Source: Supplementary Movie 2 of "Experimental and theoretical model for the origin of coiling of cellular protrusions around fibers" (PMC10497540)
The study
The authors combine a physical model of a spreading membrane with 3D live imaging to study how the leading edges of cell protrusions behave on fibres of different size and cross-section. Cells are mouse muscle myoblasts (C2C12) on thin suspended polystyrene fibres, imaged by dual-view light-sheet microscopy (diSPIM).

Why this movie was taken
It belongs to the opening set (Movies 1-3) showing a cell on a single fibre, cited with a figure that uses a 200 nm fibre. Magenta is GFP-labelled actin in the cell; cyan is the fibre, coated with rhodamine fibronectin. There is one panel. It appears to be a 3D rendering of a protrusion end viewed nearly along the fibre axis; this view and the fibre diameter are inferred, as the movie has no detailed caption. No drug treatment is mentioned. The clock runs from 00:00 to 04:57 over 120 frames, read here as min:s (about 2.5 s per frame, one of the intervals in the methods). Scale bar 5 µm.

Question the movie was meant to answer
How do the actin-labelled membrane and its extensions at the end of the protrusion move relative to the fibre over time?

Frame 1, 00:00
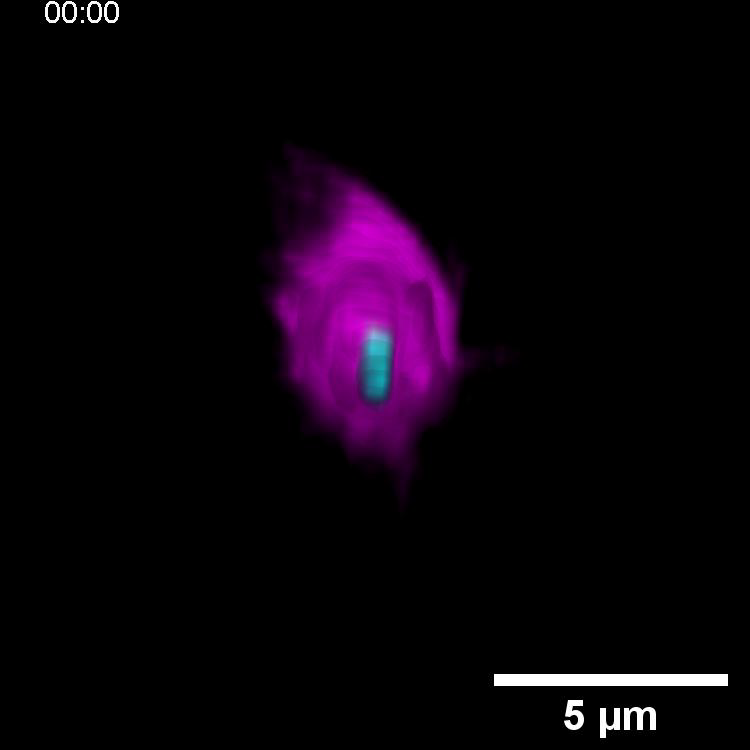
A C2C12 myoblast is sending a protrusion along a suspended polystyrene fibre. Rhodamine fibronectin marks the fibre and gives the cell's integrins a ligand to grip, and GFP-actin reports the cortex and the filament networks behind the membrane. In protrusions generally, branched actin polymerising against the membrane pushes out thin sheets, bundled filaments push out spikes, and myosin contraction, retrograde flow and membrane tension pull them back. A fibre this thin lets the membrane adhere only along a narrow, highly curved surface, so the leading edge must bend around it or project into the medium with no support. The movie asks how that edge moves around the fibre, apparently looking nearly along its axis.

At the start the protrusion already surrounds the fibre, but unevenly. An actin-rich, fin-like lobe reaches several micrometres from one side and is probably a lamellipodial sheet or ruffle. The opposite side is shorter and tapers to a faint point, while a thin spike leaves one flank, perhaps a filopodium or a sheet seen edge-on. Darker grooves between actin ridges near the fibre suggest folded membrane, although projecting depth into one view could also produce them. The fibre's own width here is blurred by optics, so it cannot confirm the 200 nm diameter. One frame cannot show whether any extension is growing, retracting or swinging around the fibre.

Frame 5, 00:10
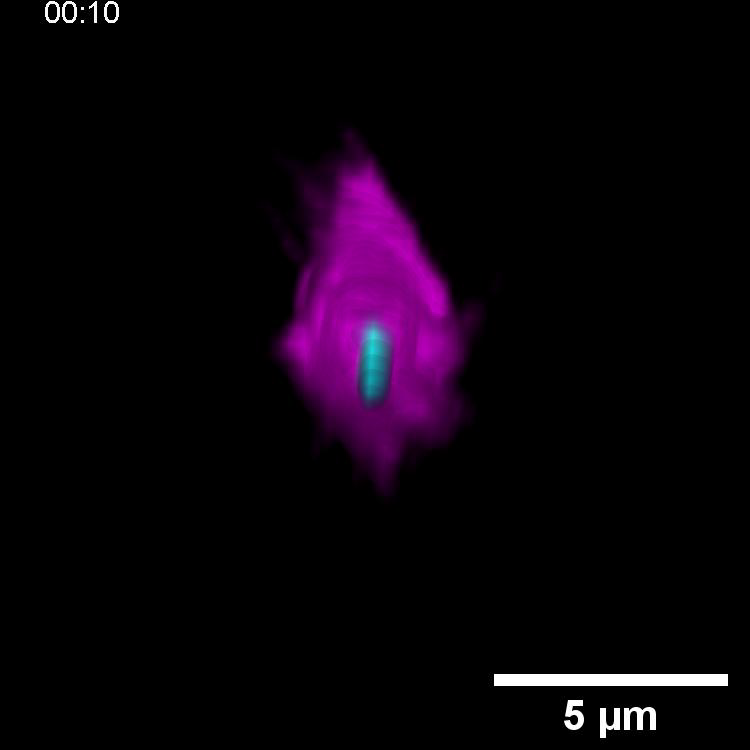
The myoblast is reshaping the leading edge around the fibre within seconds, redistributing its extensions more than enlarging them. The large fin keeps about the same reach but narrows, and its tip shifts sideways by roughly 1 µm in 10 s. Its trailing margin thins from a broad veil to a few wisps as the dense actin becomes a pointed blade. This could be a flexible sheet swinging around the fibre, or actin disassembling on one margin while assembling at the tip; GFP-actin intensity alone cannot separate these.

The thin flank spike shortens first and is lost by the end, while a broader lobe bulges just beside its base. The groove on that flank also fills in, probably because a fold opened or another sheet moved across it. The opposite flank's bump shifts in the other sense around the fibre from the fin, which argues against rigid rotation of the whole protrusion and favours local control of each extension.

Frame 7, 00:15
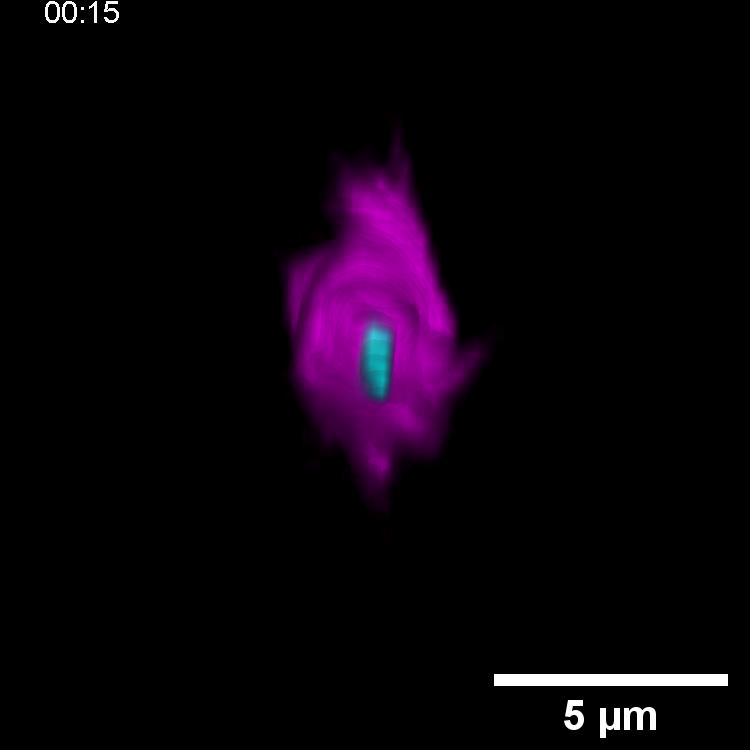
The myoblast keeps sweeping its large fin around the fibre in the same direction as before. The fin's tip moves sideways by about another 1 µm in 5 s with almost no change in reach, while its trailing wisps vanish. Its pointed end blunts and frays, leaving a thin spike on the forward edge, probably a bundled-actin extension or a sheet seen edge-on.

The spike-like extension on the flank ahead of the fin lengthens, then swings the same way and thickens. The opposite tip also shifts slightly in that sense as it grows by a few tenths of a micrometre, with a compact actin-bright spot near its base. This shared direction weakens my earlier case for purely local control and suggests partly coordinated swirling. The protrusion still is not turning rigidly, because the bump on the trailing flank slips the other way and disappears while an angular lobe unfolds nearer the fin. Torsion of the actin core or assembly biased to the forward edges could explain this; the movie cannot distinguish them yet.

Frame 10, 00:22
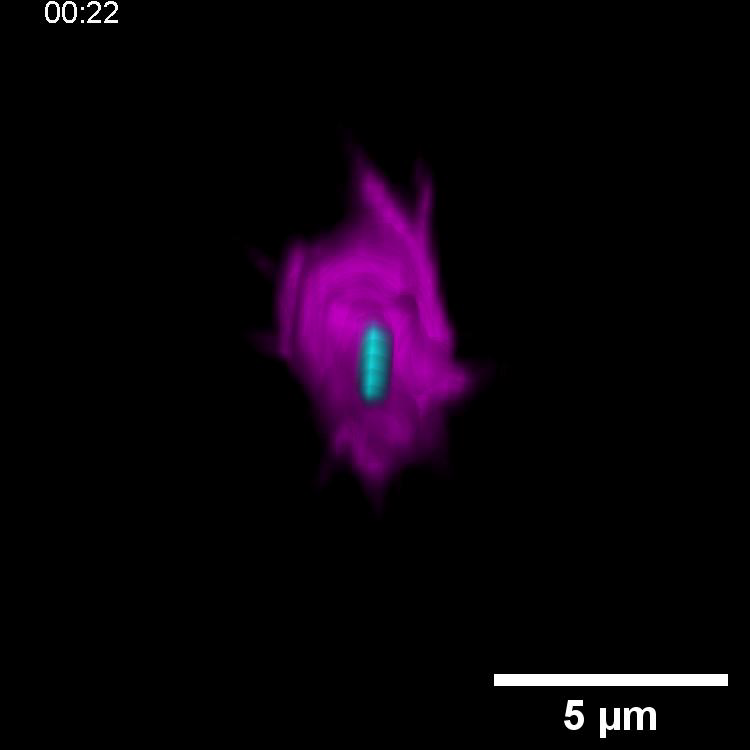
The myoblast is breaking its large fin into two narrower extensions while sprouting finer ones elsewhere around the fibre. Actin thins from the middle of the fin's blunt end, opening a V-shaped notch between two prongs. The forward prong keeps moving in the earlier direction by about 0.5 µm but loses nearly 1 µm of reach, whereas the rear prong stays almost in place. Local disassembly or retraction between stiffer actin ribs would explain this, as would the sheet folding so that its edges look like ribs.

The spikes on the two flanks both shift away from the fin, so they circle the fibre in opposite senses. This weakens the coordinated swirl I proposed at 00:15. If the view is slightly oblique, movement along the fibre could also contribute. The trailing flank's angular lobe becomes a long ridge bearing two faint spikes, and another spike emerges beside the largely unchanged opposite tip, so protrusion is probably being started at several separate sites.

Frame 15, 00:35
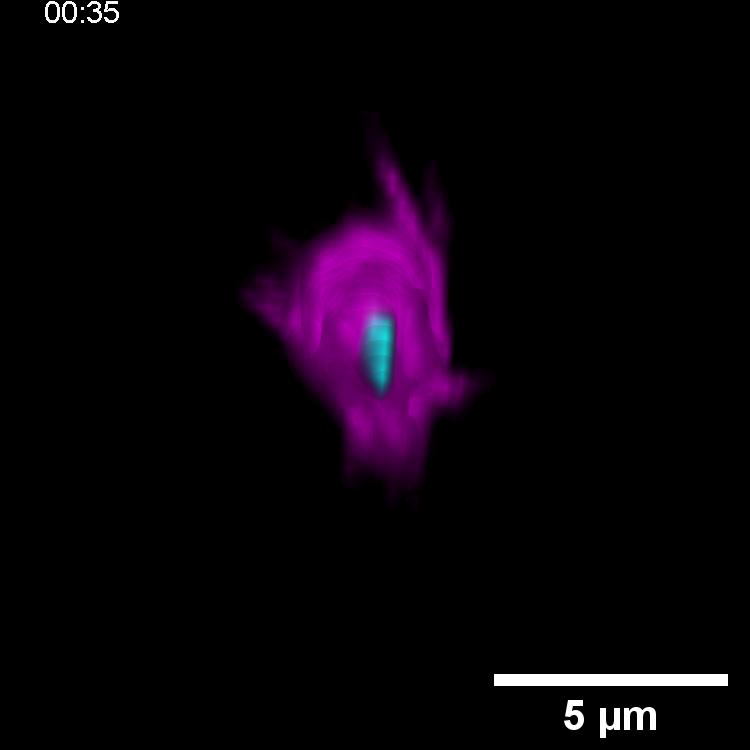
The myoblast shifts its protrusive activity from the fin toward the trailing flank. The long ridge there tips outward and, by 00:30, carries dense actin about 0.8 µm farther out as a pointed lobe. Over the next 5 s the lobe's tip moves away from the fin and frays into a diffuse fan, while the lower flank spike disappears. A folded sheet opening as actin polymerises along its margin would fit this, and so would a sheet simply turning from edge-on to face-on.

The fin's rear prong mostly holds position until about 00:30, then swings roughly 0.5 µm toward the fading forward prong. It also narrows as the actin veil behind it withdraws, leaving a rounded shoulder, so the notch is closing rather than separating two lasting extensions. The opposite tip broadens into a squared skirt, while the spike ahead of the fin barely moves. Movements in opposite senses again favour local remodelling over whole-protrusion rotation, though membrane tension could still couple these sites.

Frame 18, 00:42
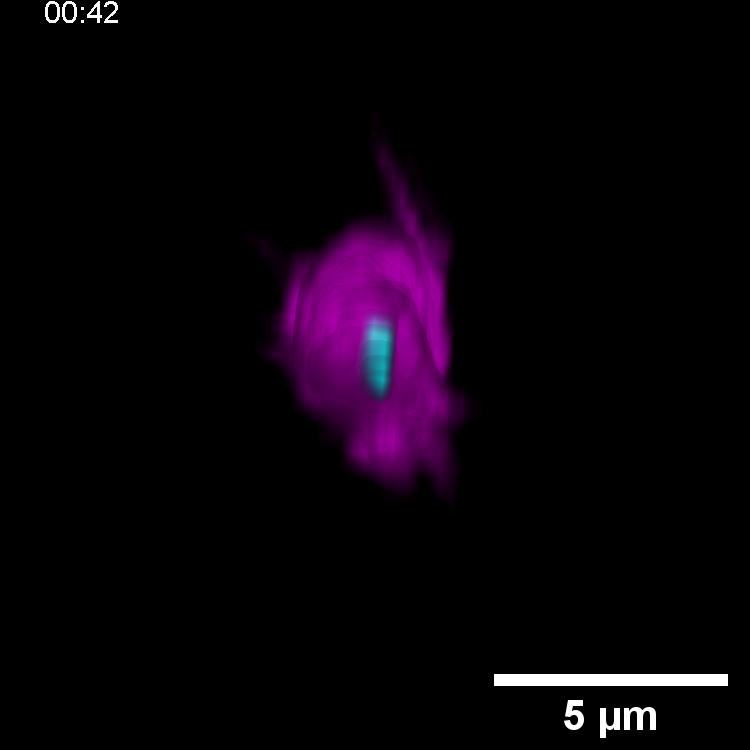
The myoblast is withdrawing most of its recent extensions, so the trailing-flank fan proves short-lived rather than a lasting shift of activity. The fan's tip moves about 1 µm away from the fin around the fibre while its actin thins to a few wisps. The flank beneath fills out and keeps a dense, grooved ridge, so the sheet may have folded back against the protrusion, although disassembly or turning edge-on would look similar.

The opposite tip changes differently: its squared skirt splits into a compact, actin-rich lobe and a pointed prong. The prong shifts roughly 0.6 µm toward the flank ahead of the fin, where the spike shortens and moves toward it. This resembles the fin's earlier splitting, suggesting that actin ribs can persist while the web between them retracts. The fin's forward prong shrinks to a shoulder, while the rear prong dims but keeps its reach, as a thinning bundle or turning sheet might.

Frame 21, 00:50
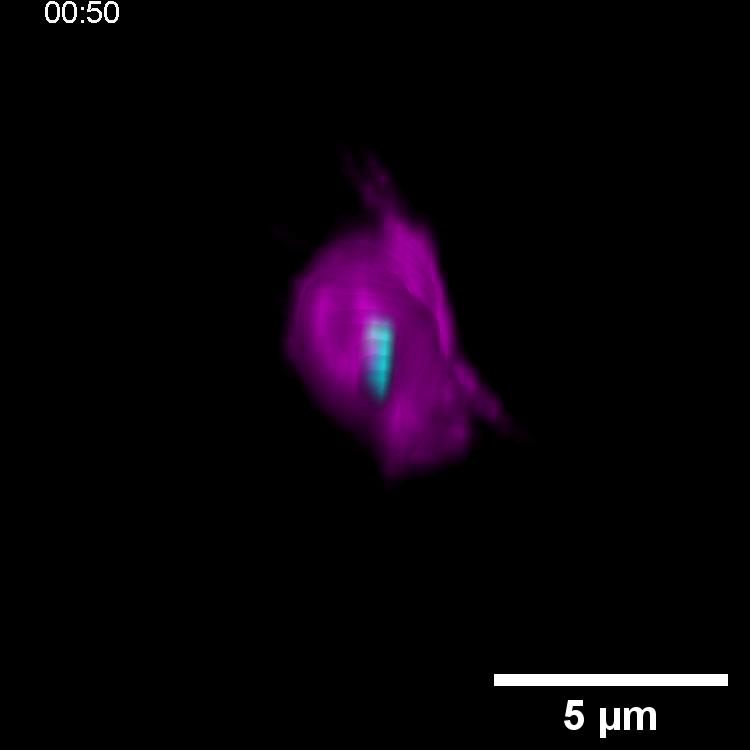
The myoblast now moves extensions on opposite sides of the fibre in the same circling sense, against the fin's early sweep. The fin's remaining prong tips back toward the trailing flank by about 0.5 µm, losing roughly 0.7 µm of reach and fraying into wisps, while actin stays dense in the sheet at its base. Across the fibre, the compact lobe follows the same sense, and its prong swings progressively about 2 µm toward the flank ahead of the fin, where it ends as a thin spike. The prong may have merged with the old flank spike there, so some of this shift could be spike regrowth.

The shared reversal revives the idea of coupled movement, perhaps through twisting of the actin core or membrane tension, but as back-and-forth swirling rather than steady rotation. The fibre stays put, which argues against a turning view. The trailing flank mostly smooths as its spikes vanish and its ridge settles inward, probably by reabsorbing or flattening its folds.

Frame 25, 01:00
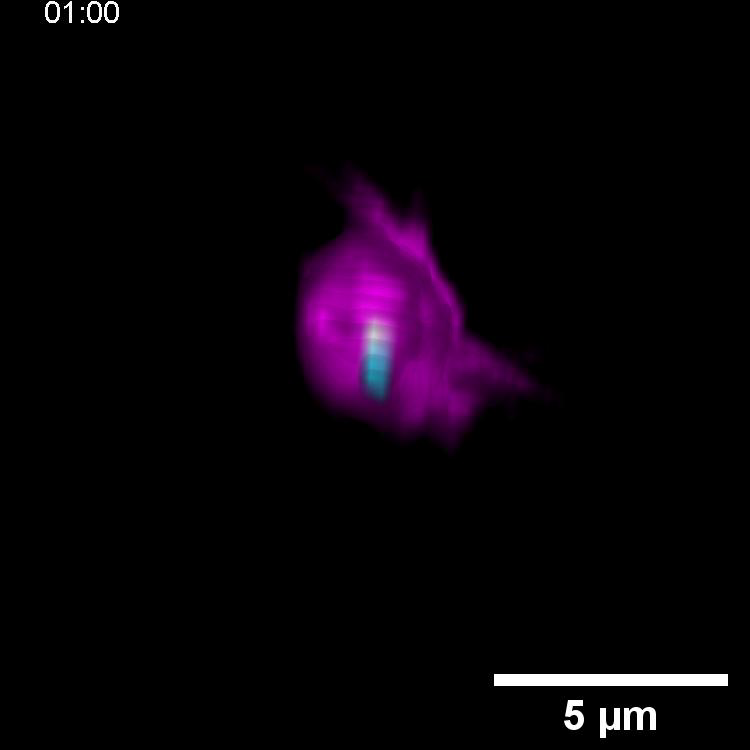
The myoblast carries the reversed circling on for another 10 s, on both the fin and the opposite side. The spike ahead of the fin swings roughly 1 µm back toward the fin and widens at its base into a webbed, triangular sheet, so actin is probably filling in beside the original rib. The opposite lobe moves differently: its pointed corner rounds off by 00:55, then an actin-bright point forms more than 1 µm farther in the circling direction by 00:57. Here, apparent movement comes at least partly from retraction at one site and assembly at the next, rather than pure twisting. The fin leans farther toward the trailing flank while a short spike rises from its forward shoulder.

Meanwhile GFP-actin brightens steadily at the fibre's covered end and now lies over more than half of the fibre's visible length, up from about a third at 00:42. The protrusion is probably creeping forward along the fibre. In the companion whole-cell movie, the actin front of what is very likely this protrusion moves about 0.4 µm along its fibre over the same 18 s. Actin drawn in from the withdrawn sheets could add to the brightening.

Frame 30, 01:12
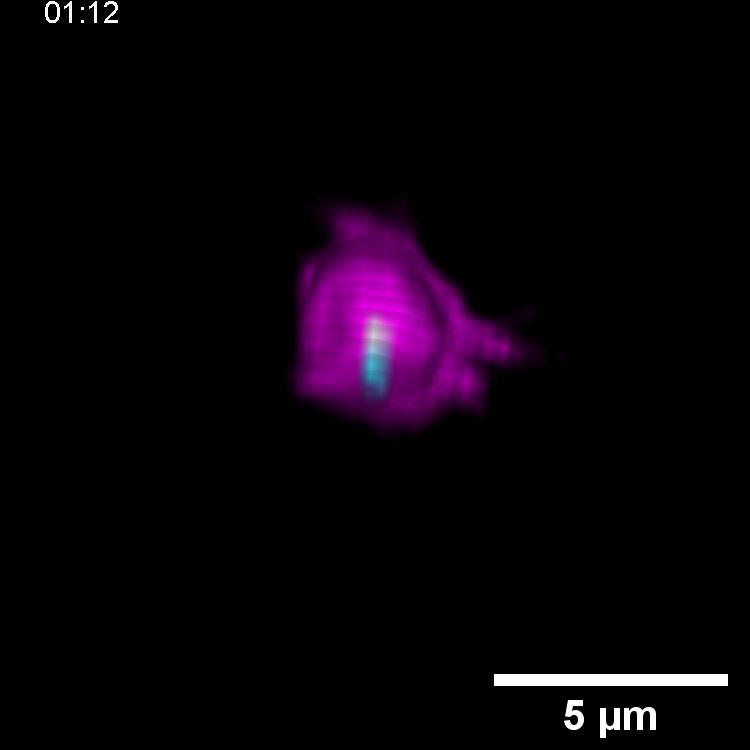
The myoblast is pulling in its fin while the reversed circling continues on the far side of the fibre. The fin loses about 0.6-0.8 µm of reach, gradually shrinking to a low, frayed crest, and the short spike on its forward shoulder is gone within 2-3 s. The webbed sheet ahead of the fin swings about 0.9 µm toward it and narrows to a beaded, actin-bright stalk, as if the web retracts and leaves its rib. The opposite lobe's corner follows by about 1 µm, briefly extending thin spikes before ending blunt.

GFP-actin spreads from patches into a continuous dome around the covered part of the fibre, bordered by a groove and an outer rim on the side toward the stalk. Forward advance explains this better than inward flow alone. What is very likely the same protrusion moves its front another 0.4 µm or so along the fibre in the companion whole-cell movie, reaching the end of the imaged stretch. The evenly striped dome is then probably the actin-filled interior seen where the image volume cuts it, rather than newly concentrated actin. Meanwhile the rounded trailing flank pushes out a corner near the opposite side from about 01:07, so new protrusion accompanies the withdrawal.

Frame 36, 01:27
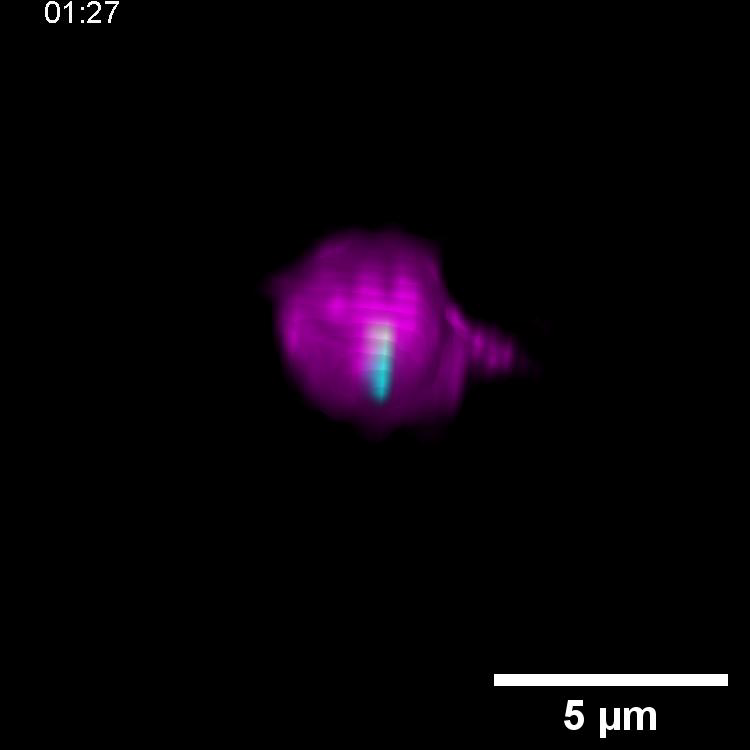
The myoblast is drawing its leading edge into a rounder cap around the fibre, probably as membrane tension or contraction pulls in sheets where actin assembly has slackened. The fin loses its last 0.6 µm or so and is almost level with the cap by 01:27. The opposite lobe's corner persists until about 01:22, then merges into a smooth flank. The stalk keeps most of its reach, consistent with a stiffer bundle, though its regular beading, which I earlier called a feature of the stalk, may come from image slices.

The reversed circling has stopped and may be giving way to the original sense. The fin's last point shifts to its forward shoulder, and the stalk tips about 0.3 µm away from the fin, mostly after 01:25. The trailing flank's corner rounds off by 01:20, then the flank bulges about 0.4 µm and a small point forms nearer the fin, so new assembly looks likelier than rotation there. The actin dome breaks into ridges beside the fibre. These are probably the parts of an uneven tip that have reached the end of the imaged stretch, with gaps between them, although folds of sheet could look similar.

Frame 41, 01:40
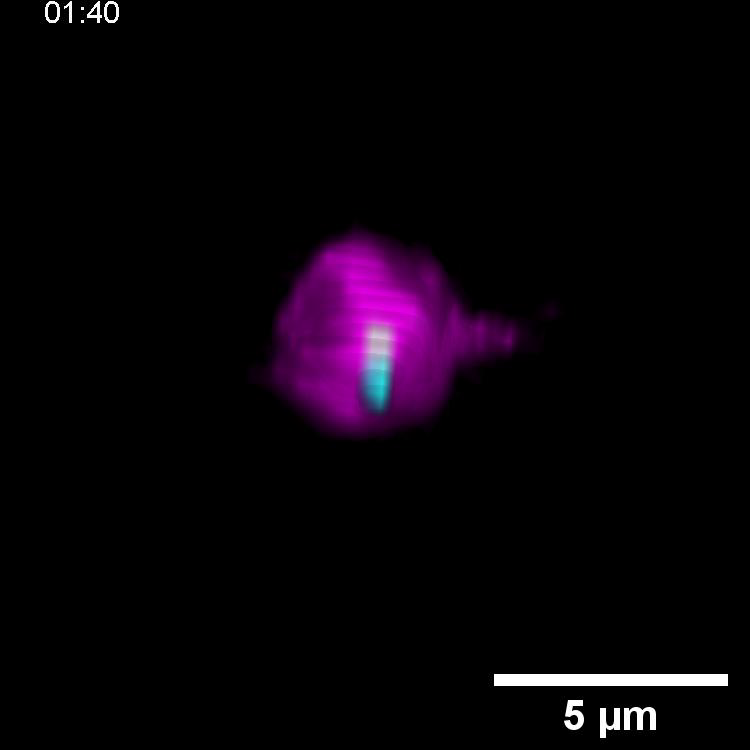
The myoblast keeps its leading edge as a compact, rounded cap but reworks the actin within it. The trailing flank's point is gone by about 01:32, leaving a smooth, actin-bright rim. Around 01:35-01:37 this rim borders a dark hollow, probably a cupped or folded sheet. By 01:40 a new point stands roughly 2 µm nearer the opposite side, so protrusion has retracted at one site and restarted at another rather than sliding along the edge.

From about 01:30 the stalk swings back toward the fin's old position, by around 0.5 µm. It keeps most of its reach while its actin dims and its base stays broad. My suggestion of a return to the original circling sense was therefore premature: both changes follow the reversed sense. Beside the fibre, the dense actin gathers into a straight-edged band reaching the cap's crest, most clearly at 01:40. The tip has probably grown to the end of the imaged stretch along that line, so the band's straight edges and stripes come from the cut through the volume and do not show a new rib.

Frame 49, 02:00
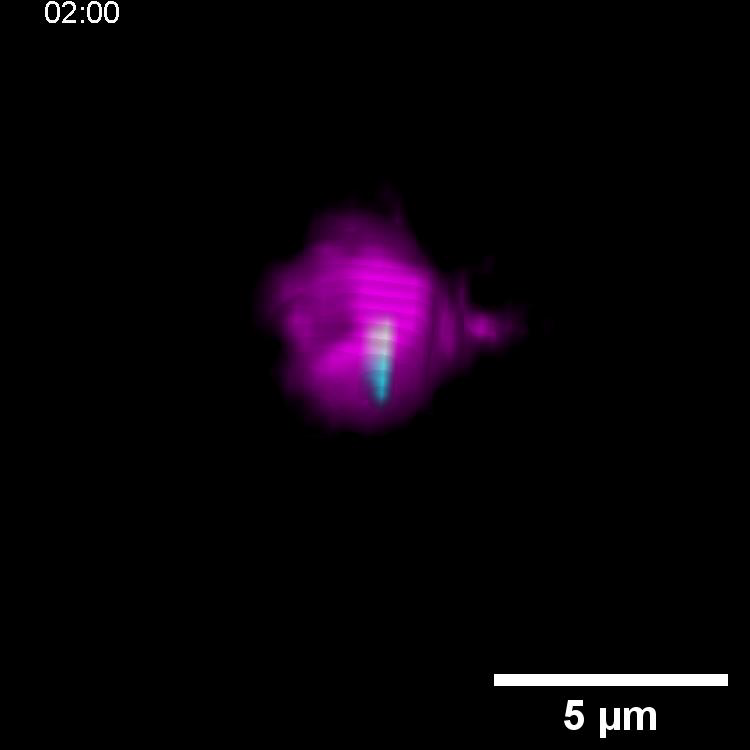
The myoblast is breaking up its compact cap into new lobes and spikes, so the rounded state was a pause rather than an endpoint. Between 01:42 and 01:47 the outer end of the dense actin band shifts nearly 1 µm in the fin's original direction. It then draws about 0.5 µm inward, leaving a faint veil and, from 01:57, a thin spike at the crest. The foremost part of an uneven tip is probably moving around the fibre while its neighbour draws back, since the front as a whole holds still along the fibre in the companion whole-cell movie.

The trailing flank loses its old point by 01:47. Faint wisps appear nearer the fin at 01:50-01:52, and by 02:00 a denser lobe stands there, separated by a notch from the remaining flank. This again looks like retraction at one site and assembly at another. The stalk stays in place while its actin dims, then gathers into a compact spot closer to the cap, perhaps through inward flow. A short spike rises beside its base, while the opposite side stays smooth.

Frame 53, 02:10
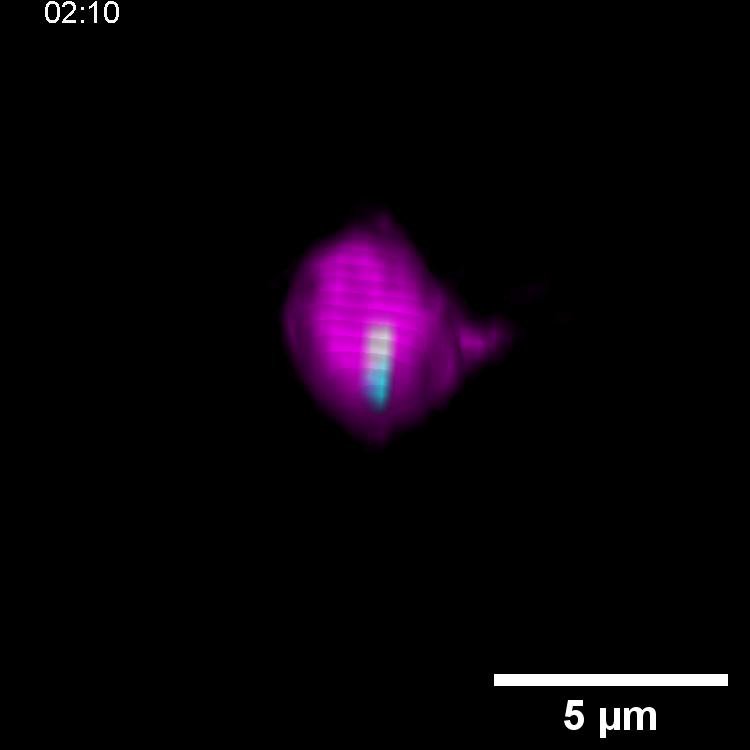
The myoblast draws its lobes back into a compact cap within about 10 s, so the break-up at 02:00 was another brief burst of protrusion. The trailing-flank lobe shrinks first as its notch fills, and by 02:05 that flank is nearly smooth, having lost about 0.5 µm of reach. The dark hollow beside the fibre then narrows between actin-bright margins and is filled by 02:10. GFP-actin reaches slightly farther along the fibre at the same time, and in the companion whole-cell movie the front of what is very likely this protrusion advances about 0.2 µm. Forward growth of the recessed part of the tip is therefore the likelier cause, with folding of the withdrawn sheet a possible addition.

Across the fibre, a faint point appears by 02:02, and its peak shifts roughly 1 µm toward the stalk by 02:10, in the reversed sense. The stalk instead tips slightly away from the fin's old position and shortens as the spike beside its base withdraws. These two converge, which again argues against rigid rotation. The crest loses its thin spike but regains a small peak, so protrusion has not stopped altogether.

